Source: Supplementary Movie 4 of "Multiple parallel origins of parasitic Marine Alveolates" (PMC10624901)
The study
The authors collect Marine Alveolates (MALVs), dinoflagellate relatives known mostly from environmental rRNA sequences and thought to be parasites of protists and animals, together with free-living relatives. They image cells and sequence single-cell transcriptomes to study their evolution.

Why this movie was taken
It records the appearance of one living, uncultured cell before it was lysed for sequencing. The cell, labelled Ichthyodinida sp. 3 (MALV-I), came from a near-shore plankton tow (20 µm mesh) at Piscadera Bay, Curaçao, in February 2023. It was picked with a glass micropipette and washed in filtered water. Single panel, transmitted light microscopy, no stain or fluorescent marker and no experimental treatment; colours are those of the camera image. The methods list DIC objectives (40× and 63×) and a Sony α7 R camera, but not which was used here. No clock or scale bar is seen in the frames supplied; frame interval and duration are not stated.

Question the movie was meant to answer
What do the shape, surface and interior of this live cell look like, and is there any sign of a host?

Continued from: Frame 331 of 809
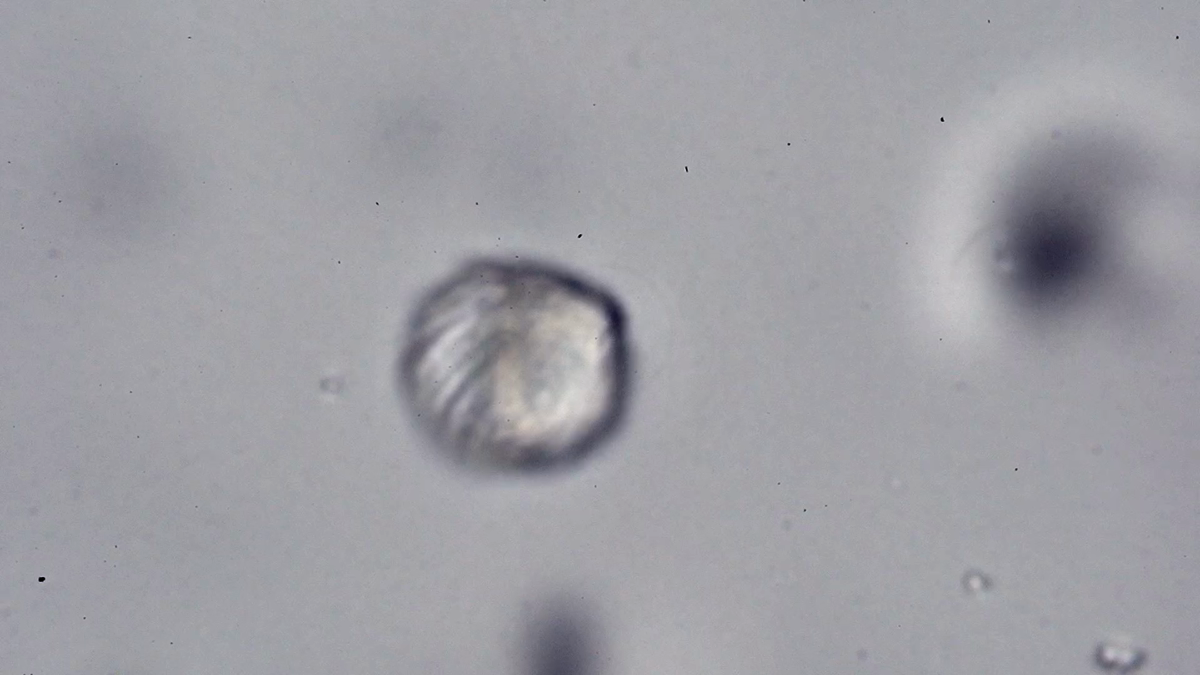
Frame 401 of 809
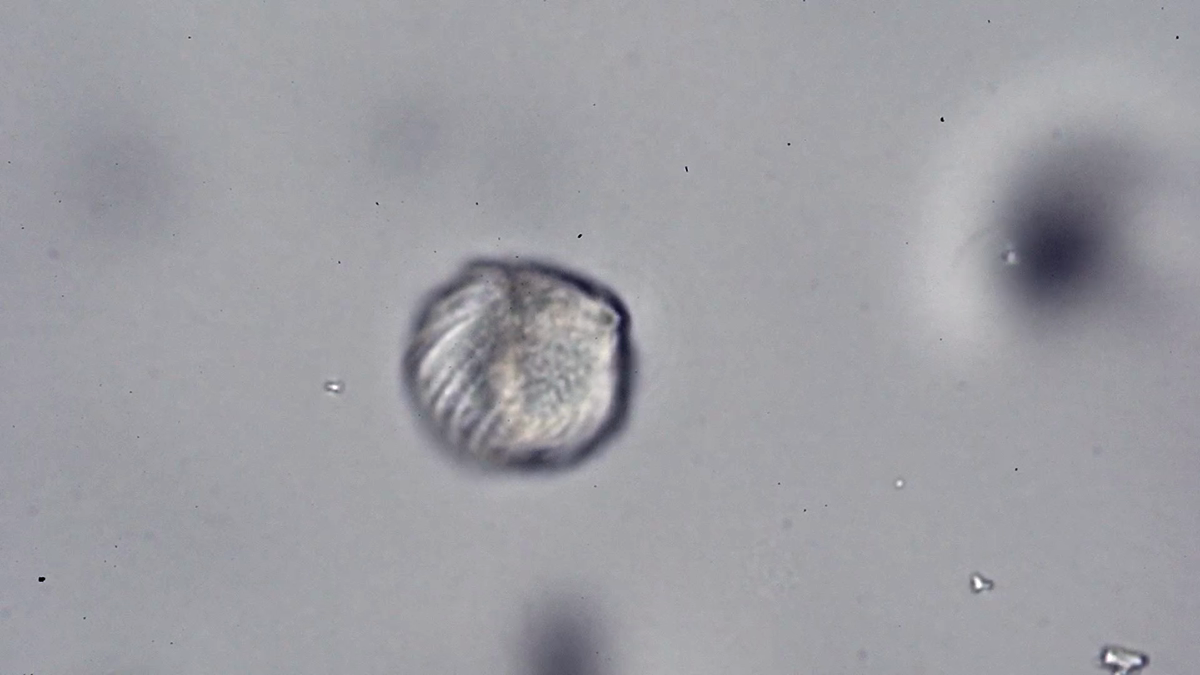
The cell stays still and keeps its shape. Focus first moves a little farther beyond its deeper face, then returns, slowly at first and faster towards the end, as slide particles sharpen again. The granules reappear as the same dense sheet on the fan side and the notch returns at the same shoulder, so both are lasting structures. That fits granules held in a layer of cytoplasm, perhaps as reserves, and confirms that their earlier fading was optical.

The broad bands on the opposite flank resolve again into many narrow, roughly parallel ridges, which trend towards the dark-body end of the band and not towards the fold pole. They could be the far ends of folds that run round the cell from one pole to the other, but no single fold can be followed that far. Their return in the same arrangement argues against active rippling, but cannot separate a patterned cortex from a stably wrinkled envelope. The short oblique streaks on the fan side near the fold pole return too, so the covering is folded there as well, perhaps more shallowly, with granules hiding some of it. No flagella or host appear.

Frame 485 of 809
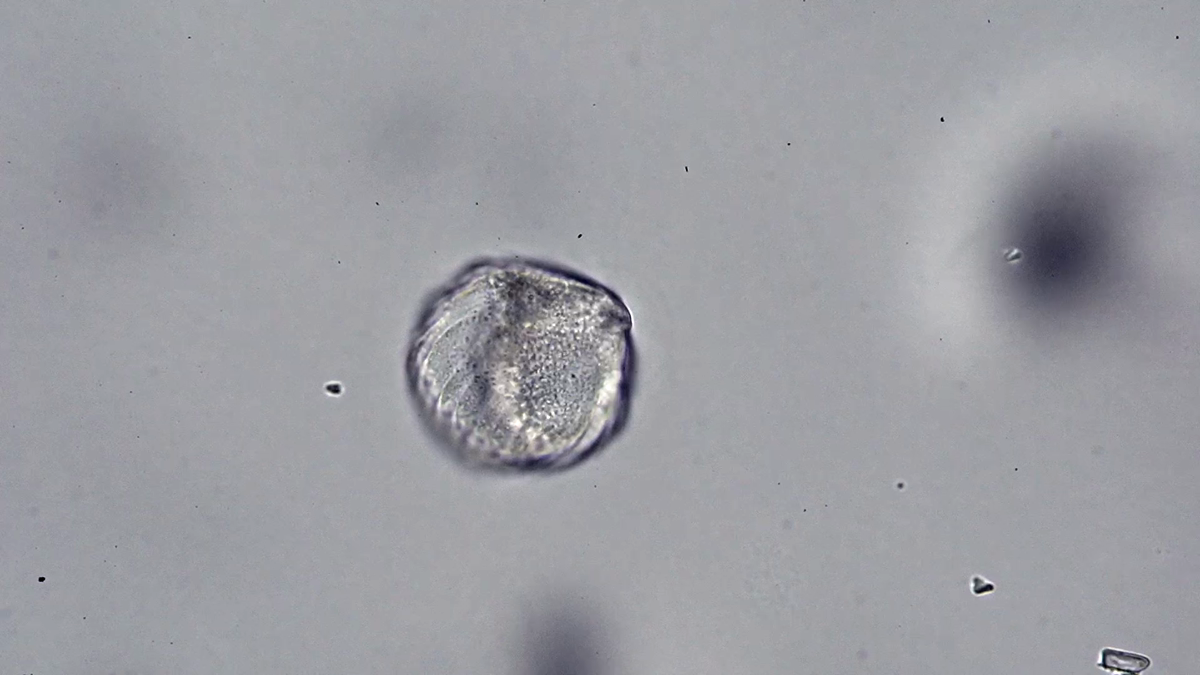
The cell keeps its shape as focus rises through its deeper face and back inside, slowly at first and faster at the end. It does not swim, but since focus first reached this level it has drifted about 2% of its width towards its dark-body end and turned by about one degree, too slow and smooth to suggest active motion. Slide particles reverse contrast in step with the focus, so the changing detail reads as depth. The broad stripes opposite the fan sharpen into narrow ridges, then only a few thin curved lines remain, and fine dark dots appear between them. The dots sharpen as the ridges fade, so they probably sit just beneath the covering, in a thin layer of cytoplasm over the vacuole; they could be small organelles, reserves or docked extrusomes.

On the fan side the granule sheet returns in the same place, denser than the dots opposite. Fine curved lines along its outer edge support folding there too. The shoulder notch now looks like a dark cleft beneath a thin, bulging lip, which fits an infolded or overlapping covering. A flagellar groove is only a guess, since no flagella are visible. No host appears.

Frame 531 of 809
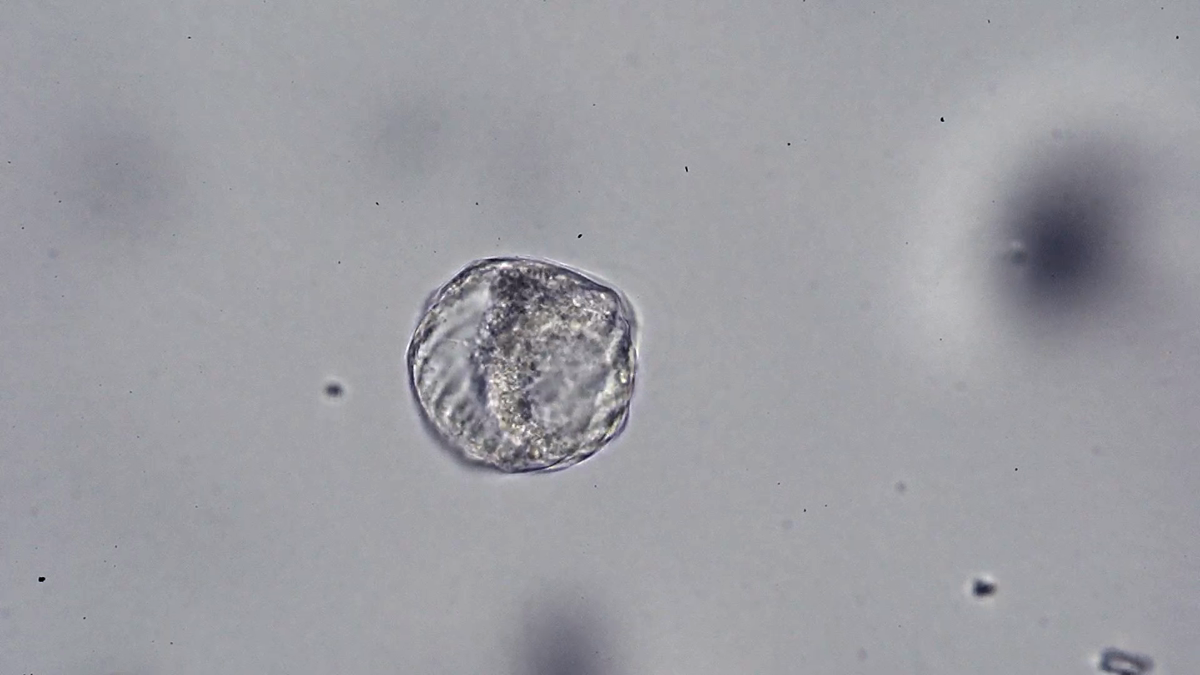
The cell keeps its shape while focus rises through the deeper cytoplasm, slowly and then quickly at the end, showing how the granule sheet joins the band. Against the slide particles it now lies about 5% of its width from where it started and has turned by about two degrees, probably passive drift. On the fan side the granules blur first towards the flank and last beside the band, leaving the clear compartment open. That reverses the order seen on the way down, so the sheet is probably a fixed lining that slopes up into the band around a vacuole, perhaps storing reserves. Granule migration would not be expected to retrace the focus.

The small ring-like body returns in the band near its dark-body end, in the same place as on the first descent, so it is probably a fixed vesicle or droplet; it is too indistinct to call a nucleus. Fine threads reappear in the other compartment, supporting cytoplasmic strands there. The margin sharpens into thin, locally doubled lines, which fits overlapping pleats or a slightly separated envelope. The deeper part of the shoulder cleft fades; a notch was seen nearer the cell's middle at this shoulder, so the infolding may run some way round the flank. No flagella or host appear.

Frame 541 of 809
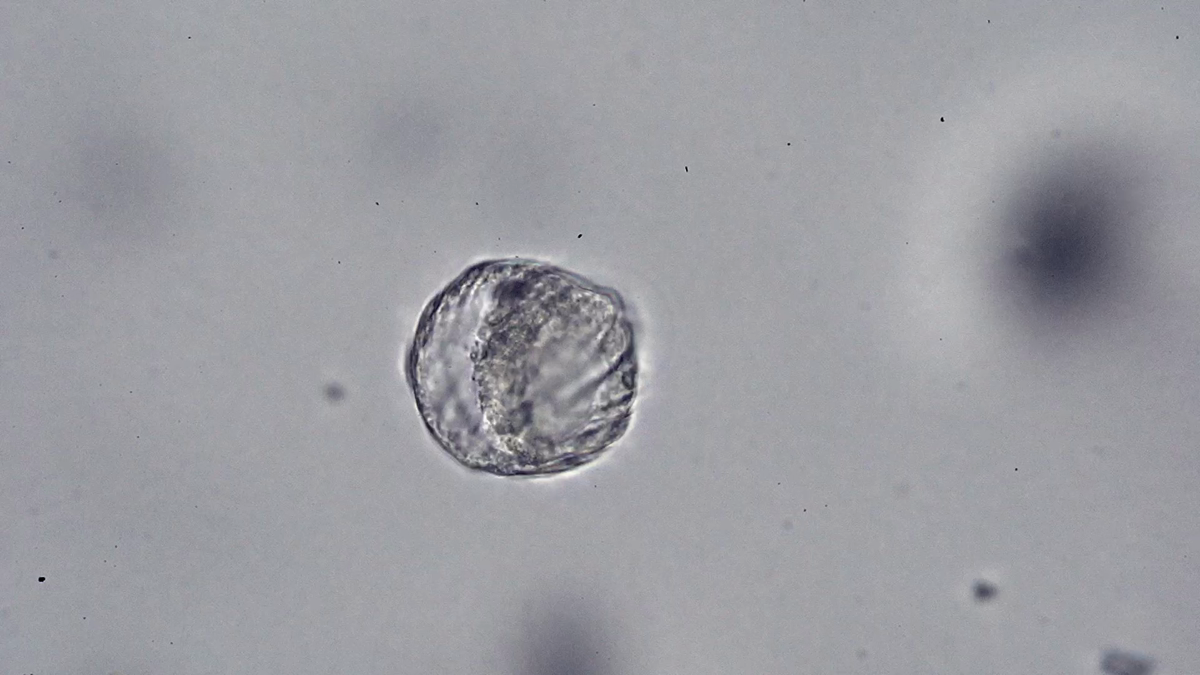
The cell stays still and keeps its shape while focus rises quickly through its middle, then almost settles, showing how its fan side is folded. Oblique folds sharpen at the fan-side flank and blur towards the band, where they pass over the vacuole. Each meets a dent in the margin, so this is real relief in the covering. The notch with a rounded lip sharpens at the shoulder again, with a fold running into it; together with the deeper cleft it may form one long infolding around the flank, or two pleats may meet there. A small, dark-rimmed body lies between folds at this flank, where it also lay on earlier passes, and may be a vesicle beneath the covering.

The dark body regains contrast at its usual end of the band, again as a fixed inclusion, still unidentified. The band's border with the opposite compartment is lined by small rounded bodies, probably vesicles or reserve droplets against a vacuole membrane. Fine threads leave this border and then fade, which supports internal strands. No streaming, flagella or host appear.

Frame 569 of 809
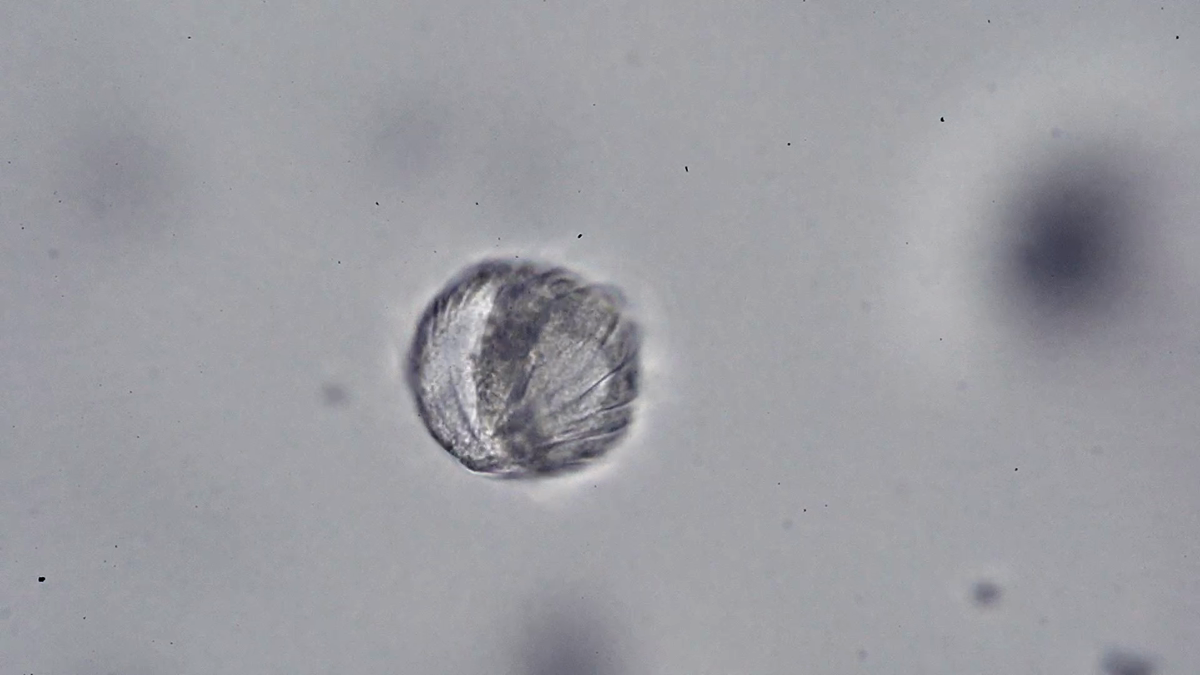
The cell stays still and keeps its shape while focus rises from its middle towards the folded near face, slowly at first and fastest at the end. The fan sharpens first at the flank and then inward over the clear compartment, as expected for folds following a domed surface. Fine stippling appears between the folds as the vacuole's clear view is lost, so a thin layer of cytoplasm probably covers the vacuole here too, much sparser than the granule sheet on its deeper side. Reserves, if that is what the granules are, would then be concentrated towards one face.

In the opposite compartment, the blurred streaks give way to fine stippling and thin curved lines, which supports my placing those streaks on the deeper covering. The short dark line beside the band returns, still pointing to the fold pole, as a fixed fold or strand would. The shoulder lip blurs, so that infolding probably does not continue far onto the near face. No flagella or host appear.

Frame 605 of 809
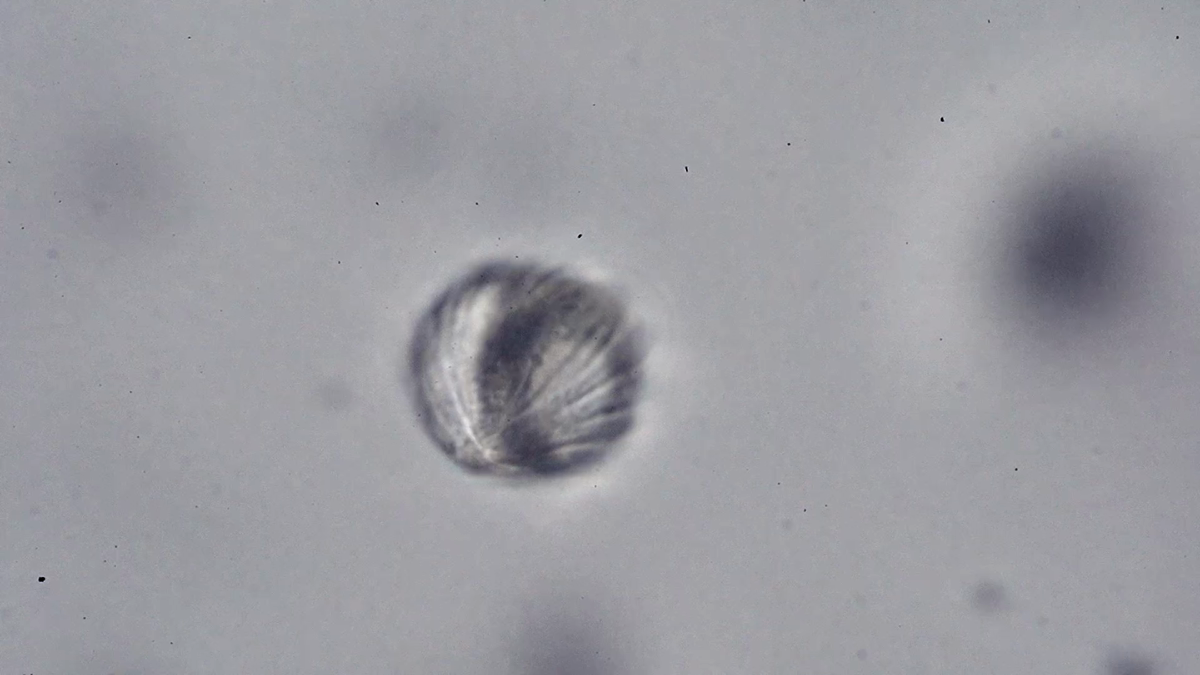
The cell stays still and keeps its shape while focus rises through its near face and just beyond it, slowly at first and faster at the end, separating the covering from the cytoplasm beneath. Fine stippling on the fan side is clearest early, then fades while the folds persist and can be followed inward to the pole. That order fits a thin layer of granular cytoplasm under a folded covering, though ridges also stay visible out of focus more readily than granules do.

The short line with the knob remains distinct as the band blurs into a dark mass, and it now runs almost to the convergence point, like the fan folds and the line on the opposite flank. It is therefore probably a fold or groove of the near surface; a flagellum lying motionless there is less likely but not excluded. The shared pole could reflect cortical organisation or an attachment point gathering slack covering. No host is apparent.

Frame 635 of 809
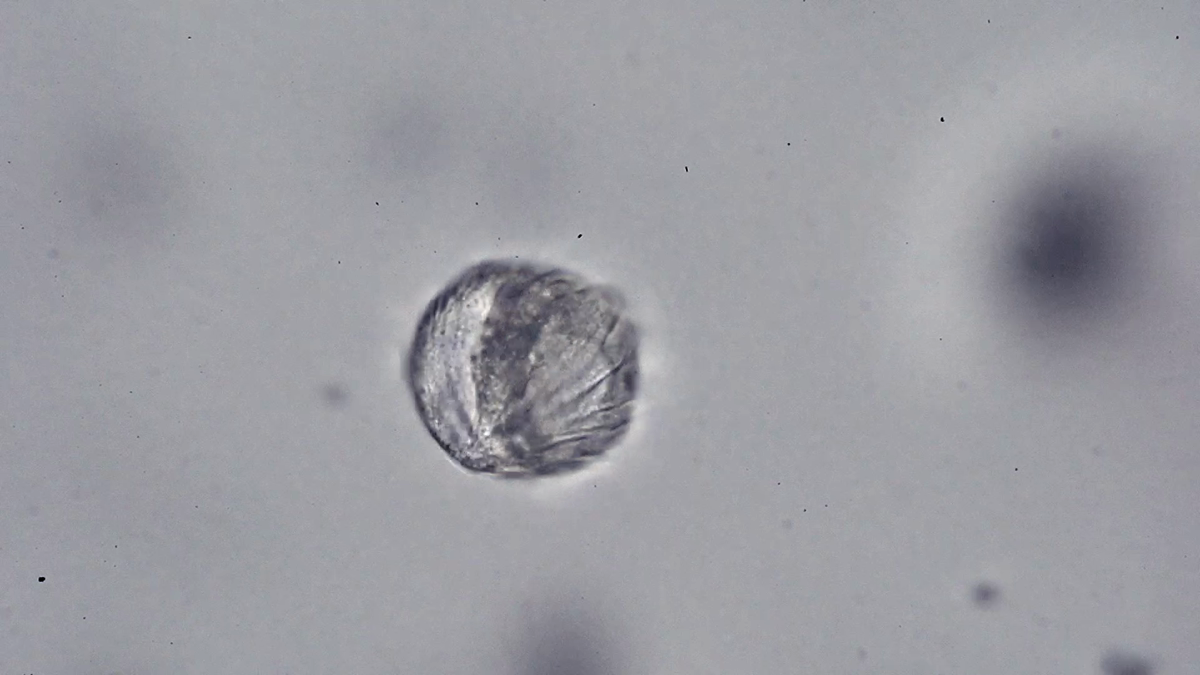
The cell stays still and keeps its shape. Focus first lingers just beyond the near face, then drops abruptly back into the cell, and slide particles sharpen in step. While focus barely changes, the folds and the knobbed line hold their positions, with no beating or rippling, which further favours a fixed fold over an active flagellum.

On re-entry, the broad bright rays of the fan become fewer, thinner dark creases towards the flank, so their earlier breadth was largely optical. One crease bends along the margin towards the shoulder lip and seems to meet other folds. That fits overlapping pleats in the covering, though a slack envelope could crease this way too.

Fine granules reappear beneath both flanks. Bright ones gather near the fold pole and over the opposite flank, so I probably overstated their concentration on the fan side's deeper face; some reserves, if that is what they are, also lie here. No host is apparent.

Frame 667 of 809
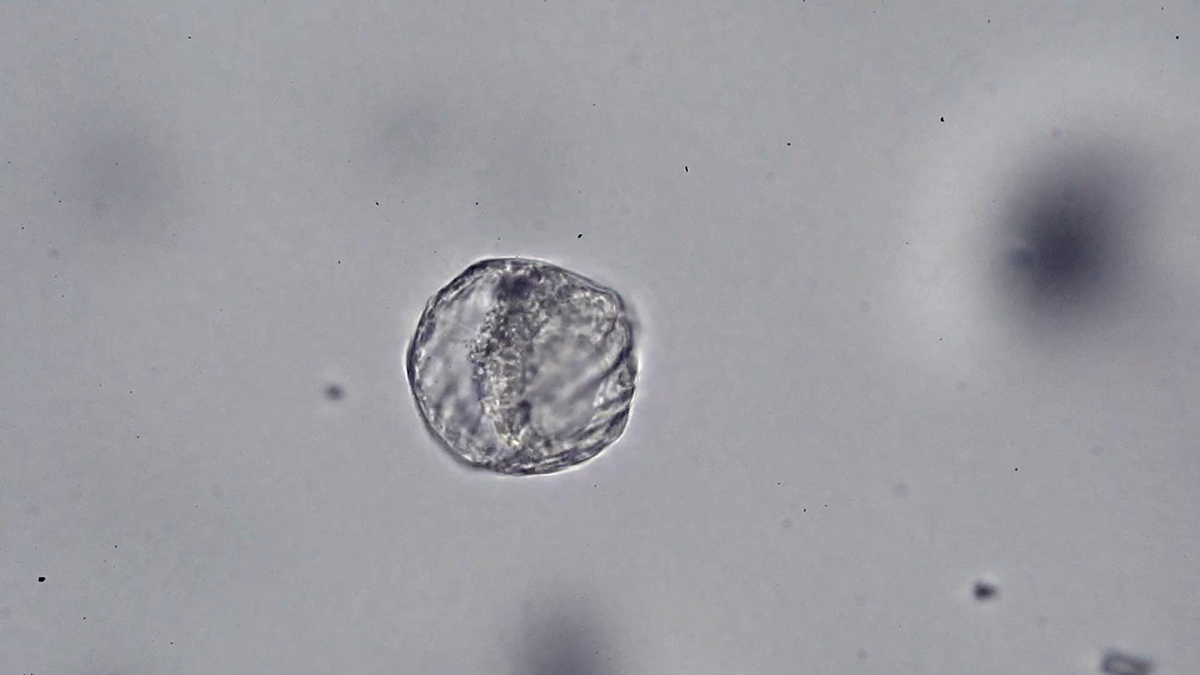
The cell keeps its shape, and a long steady view near its middle gives a second test of internal activity, this time in the vacuolated interior. Focus drops quickly, holds for most of the interval, then drops again at the end. During the hold, the granules in the band, the beads along its border and a thin thread crossing the compartment opposite the fan all keep their positions. No streaming or transport along the thread is visible, so it could be a static cytoplasmic strand or a membrane crease; very slow transport could be missed.

At the fan flank, neighbouring folds and the margin enclose small pale pockets, which fits overlapping pleats or a covering locally lifted from the cytoplasm. With the last drop, the band resolves into a granular column, and the smaller dark patch near the fold pole gains contrast while the dark body persists at the other end. Both are therefore stable inclusions at about mid-depth, still unidentified. No flagella or host appear.

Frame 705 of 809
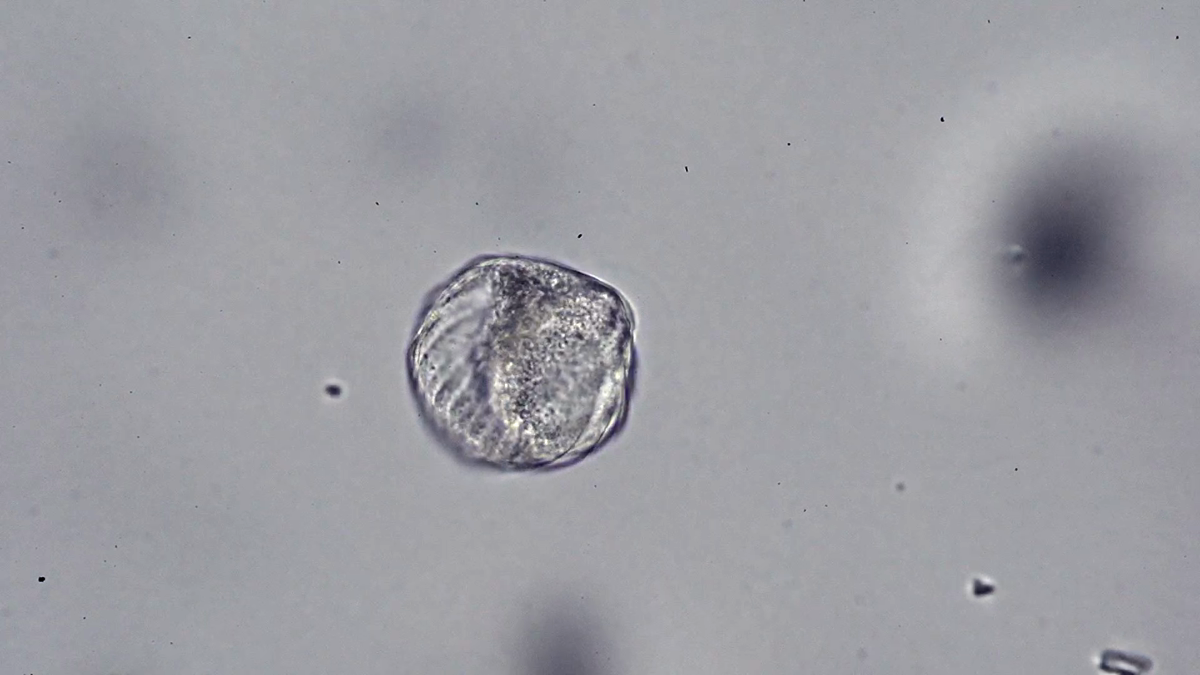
The cell keeps its shape while focus finishes a quick drop and then sinks from its middle towards the deeper face, slowly and then faster, revealing the cytoplasm beneath the fan-side compartment as a shallow bowl. Against the slide particles it has now moved about 6% of its width since the start and turned by about three degrees, still with no sign of swimming. Granules close in on the clear space from the band and from both the shoulder and fold-pole ends, leaving a rounded clearing that then fills with stippling. This repeats the order of the first descent, as a fixed lining curving under a vacuole should; migrating granules would be unlikely to do so. The layer could store reserves, but a few granules now look ring-like and may be small vesicles, so the contents are probably mixed.

The smaller dark patch near the fold pole fades early, while the dark-body end stays dark but turns granular, so part of that darkness may be packed granules. The oblique fan folds give way to a thin line running along the flank, perhaps the edge of an overlapping pleat, as the opposite flank's deeper ridges sharpen. No streaming, flagella or host appear.

